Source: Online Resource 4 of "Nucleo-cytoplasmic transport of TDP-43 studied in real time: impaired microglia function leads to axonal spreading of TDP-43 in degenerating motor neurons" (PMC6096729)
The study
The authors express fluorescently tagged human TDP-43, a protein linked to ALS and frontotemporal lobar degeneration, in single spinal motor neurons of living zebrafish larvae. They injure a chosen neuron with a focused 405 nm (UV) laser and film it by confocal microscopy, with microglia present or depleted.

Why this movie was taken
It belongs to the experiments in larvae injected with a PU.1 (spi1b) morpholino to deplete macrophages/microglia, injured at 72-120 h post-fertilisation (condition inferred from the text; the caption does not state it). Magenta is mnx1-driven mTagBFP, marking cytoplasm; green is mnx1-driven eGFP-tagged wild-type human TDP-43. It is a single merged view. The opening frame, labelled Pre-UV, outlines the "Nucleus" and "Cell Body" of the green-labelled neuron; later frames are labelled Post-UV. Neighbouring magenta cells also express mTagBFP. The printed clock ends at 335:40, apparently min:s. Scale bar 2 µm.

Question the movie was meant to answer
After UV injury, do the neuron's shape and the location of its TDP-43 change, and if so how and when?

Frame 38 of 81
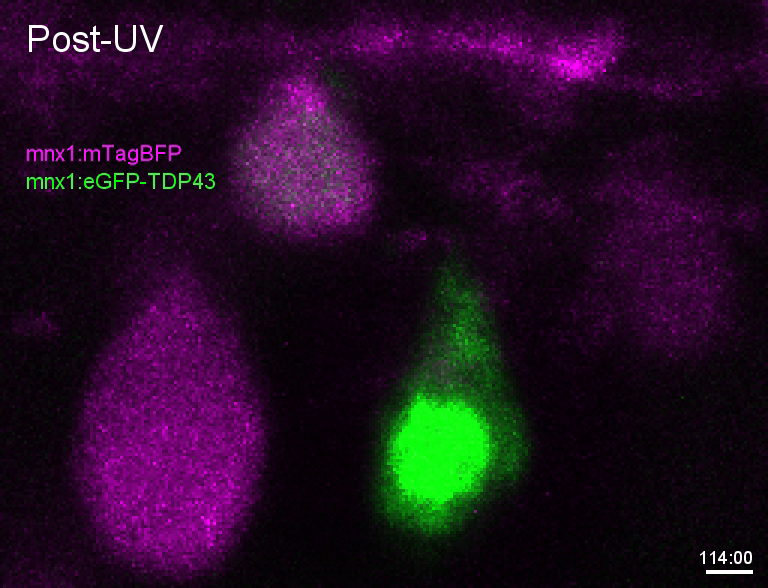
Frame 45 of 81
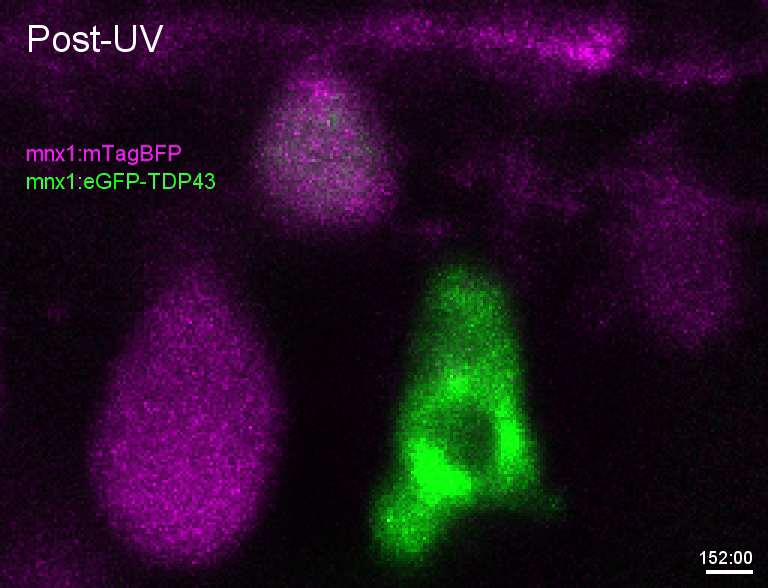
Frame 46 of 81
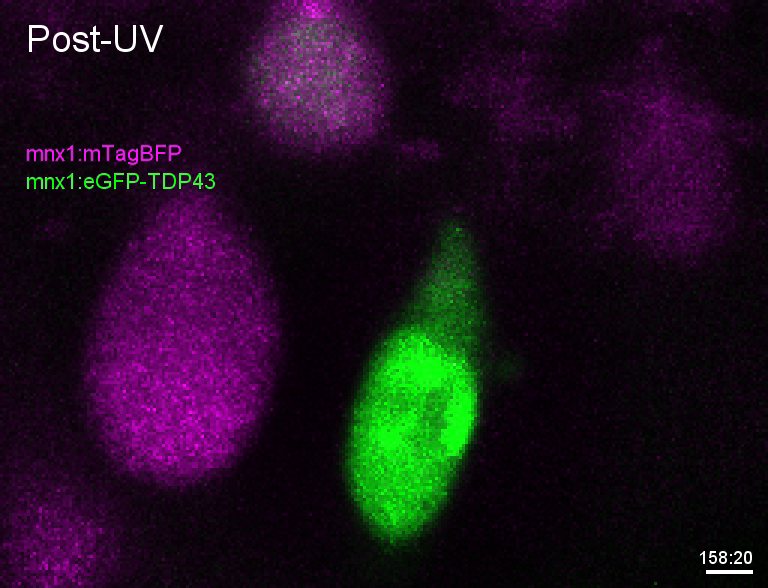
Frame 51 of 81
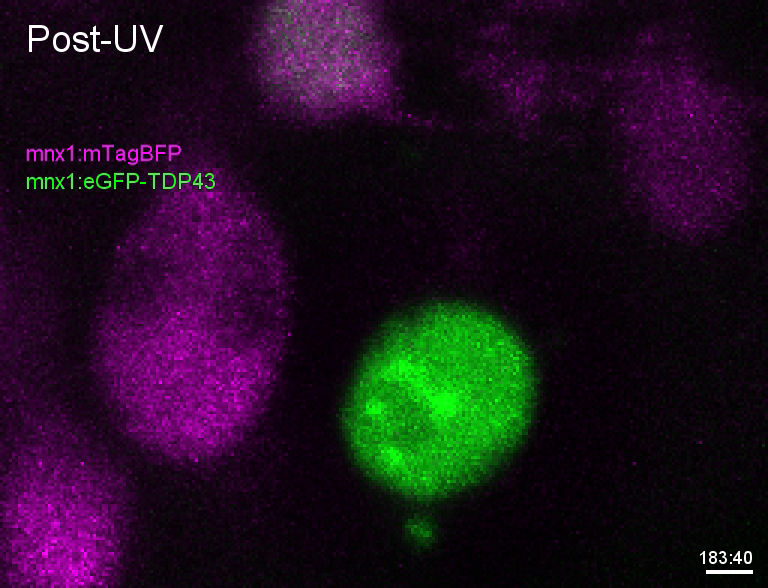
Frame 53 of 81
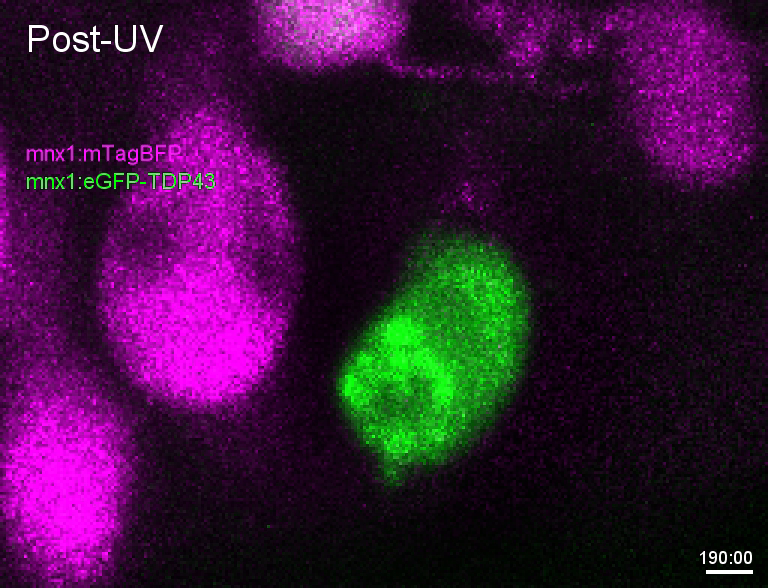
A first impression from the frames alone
A TDP-43-poor space bordered by bright crescents persists through strong changes in soma shape. Seen: a dim gap appears as the nuclear pool splits at 133 min and is a rounded void ringed by bright patches at 145-152 min. It remains traceable in the ovoid at 158-171 min, in the near-sphere at 183 min and as a broken ring at 190 min. Inference: the nucleus may have inverted from TDP-43-rich to TDP-43-poor, with protein held at its margin or on condensed chromatin. A vacuole or an enlarged excluded domain could look the same. A compartment that survives so much deformation argues against simple mixing.

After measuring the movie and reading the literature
Dark hole ringed by TDP-43 before neuron bursts
In one laser-injured zebrafish motor neuron, a dark space with a bright, uneven rim of the protein TDP-43 is seen in the region of the former nucleus for about an hour before the cell collapses; the authors picture it and call the bright pieces a fragmenting nucleus, but what fills the dark space is untested.

What fills the dark space could not be tested: this film has no nuclear or membrane marker. Everything below concerns one neuron.

In a healthy motor neuron TDP-43 fills the nucleus in bright clumps. After laser injury it spills into the cytoplasm, the cell swells and then collapses. The first reader noticed that, before the collapse, the former nuclear region looks like a dark hole with bright crescents, and asked whether the nucleus has turned from TDP-43-rich to TDP-43-poor.

The hole is there. Frames 41 to 54 contain eleven separate time points, 133 to 196 min, and a closed dark spot was found in ten. Seven of these stand clear of noise; frames 41, 53 and 54 do not by area. It is widest at 152 min, 4.4 µm2 and half as bright as its surroundings. In eight of ten frames its centre is also dimmer than distant cytoplasm. Leakage alone would only make the two equal, so something seems to keep TDP-43 out.

Several measurements count against one lasting compartment. The hole's area changes about fourfold between frames, the rim is incomplete in two frames, and its radius is not constant in averaged profiles. The start time is unknown, because the display clips the nucleus from frame 28 to about 39, while smaller dark domains were visible earlier.

I lean towards a disintegrating nucleus with TDP-43 left at its margin (about 45%). At collapse the bright remnant stays while the diffuse signal goes, as bound protein would, although exchange was not measured. A vacuole pushing nuclear pieces apart is nearly as credible (about 33%): another injured neuron, in Online Resource 6, carries a lasting dark space outside its nucleus. The faint magenta signal does not settle it.

The pattern is not general. Of four other movies opened, two were testable; neither repeats it clearly, and one shows a compact core instead. A still, Fig. 7biv, does show a hole in a second swollen neuron.

The source paper already pictures this. Fig. 5 appears to be the same neuron; panel bii matches frame 45, and the authors call the bright pieces a fragmented, karyorrhexic nucleus. In what I read they do not discuss or measure the dark centre. Passive exit of TDP-43 (PMC5935693) accounts for the spill but not the centre. The finding is mostly the authors' own, with a small unmarked addition. Histone, lamin and membrane labels in the same cell, without display clipping, would decide.

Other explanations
1. Vacuole or swollen organelle pushing nuclear pieces apart, about 33%. For: void dimmer than cytoplasm in 8 of 10 frames; in Resource 6 a dark domain of about 1.1-2.6 µm2 persists outside the nucleus, so a dying motor neuron can form such spaces; erratic size. Against: position in the nuclear pool; weak magenta evidence. Needed test, not possible here: membrane label.
2. Enlarged version of excluded domains already in the healthy nucleus (nucleolus-like), about 15%. For: 0.3-1.0 µm2 holes at frames 9-26. Against: continuity hidden by clipping in frames 28-39; the hole reaches 4.4 µm2.
3. Optical or display effect, about 7%. Noise is excluded for frames 44-51 only. Refocusing may explain area jumps, and the cup shapes of frames 55-63 show that a section through a cup could look like a ring.
4. Leakage to equilibrium alone: does not explain a centre below cytoplasm, though it fits frames 41 and 46 (1.06, 1.10).

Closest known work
PMC6096729 (source; opened) is nearest: same cell and void in Fig. 5bii-iv, called karyorrhexis. Left over: the void itself, its size, and its being below cytoplasm in 8 of 10 frames of one neuron.
PMC4553390 (opened, selected passages): same UV method in zebrafish spinal neurons, with AnnexinV and blebbing; the passages read give no intranuclear detail.
PMC5935693 (opened, selected passages): TDP-43 leaves the nucleus mainly by passive diffusion; accounts for the spill, not for a centre below cytoplasm; apoptotic cells not scored there.
PMC7184752 (search abstract only): nuclear envelope permeability rises in apoptosis.
PMC2713420 (search abstract only): nuclear events after caspase-3, background.
That apoptotic chromatin condenses at the nuclear margin and parts from ribonucleoproteins is established knowledge, from memory; my searches retrieved no TDP-43 film of it.

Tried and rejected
Onset at 133 min: unsupported, display clipped in frames 28-39. Pure noise: rejected for frames 44-51, not by area for 53-54, and weak at 41. Constant rim radius as proof of a nuclear compartment: dropped, because the search range was capped and averaged profiles vary from about 1.0 to 2.0 µm. Magenta as a vacuole test: too weak. One rigid compartment: not shown, area varies about 4-fold between frames. Resource 9 as a replicate: saturated. Searches for apoptotic ring-stage chromatin and hnRNP segregation: no direct match.

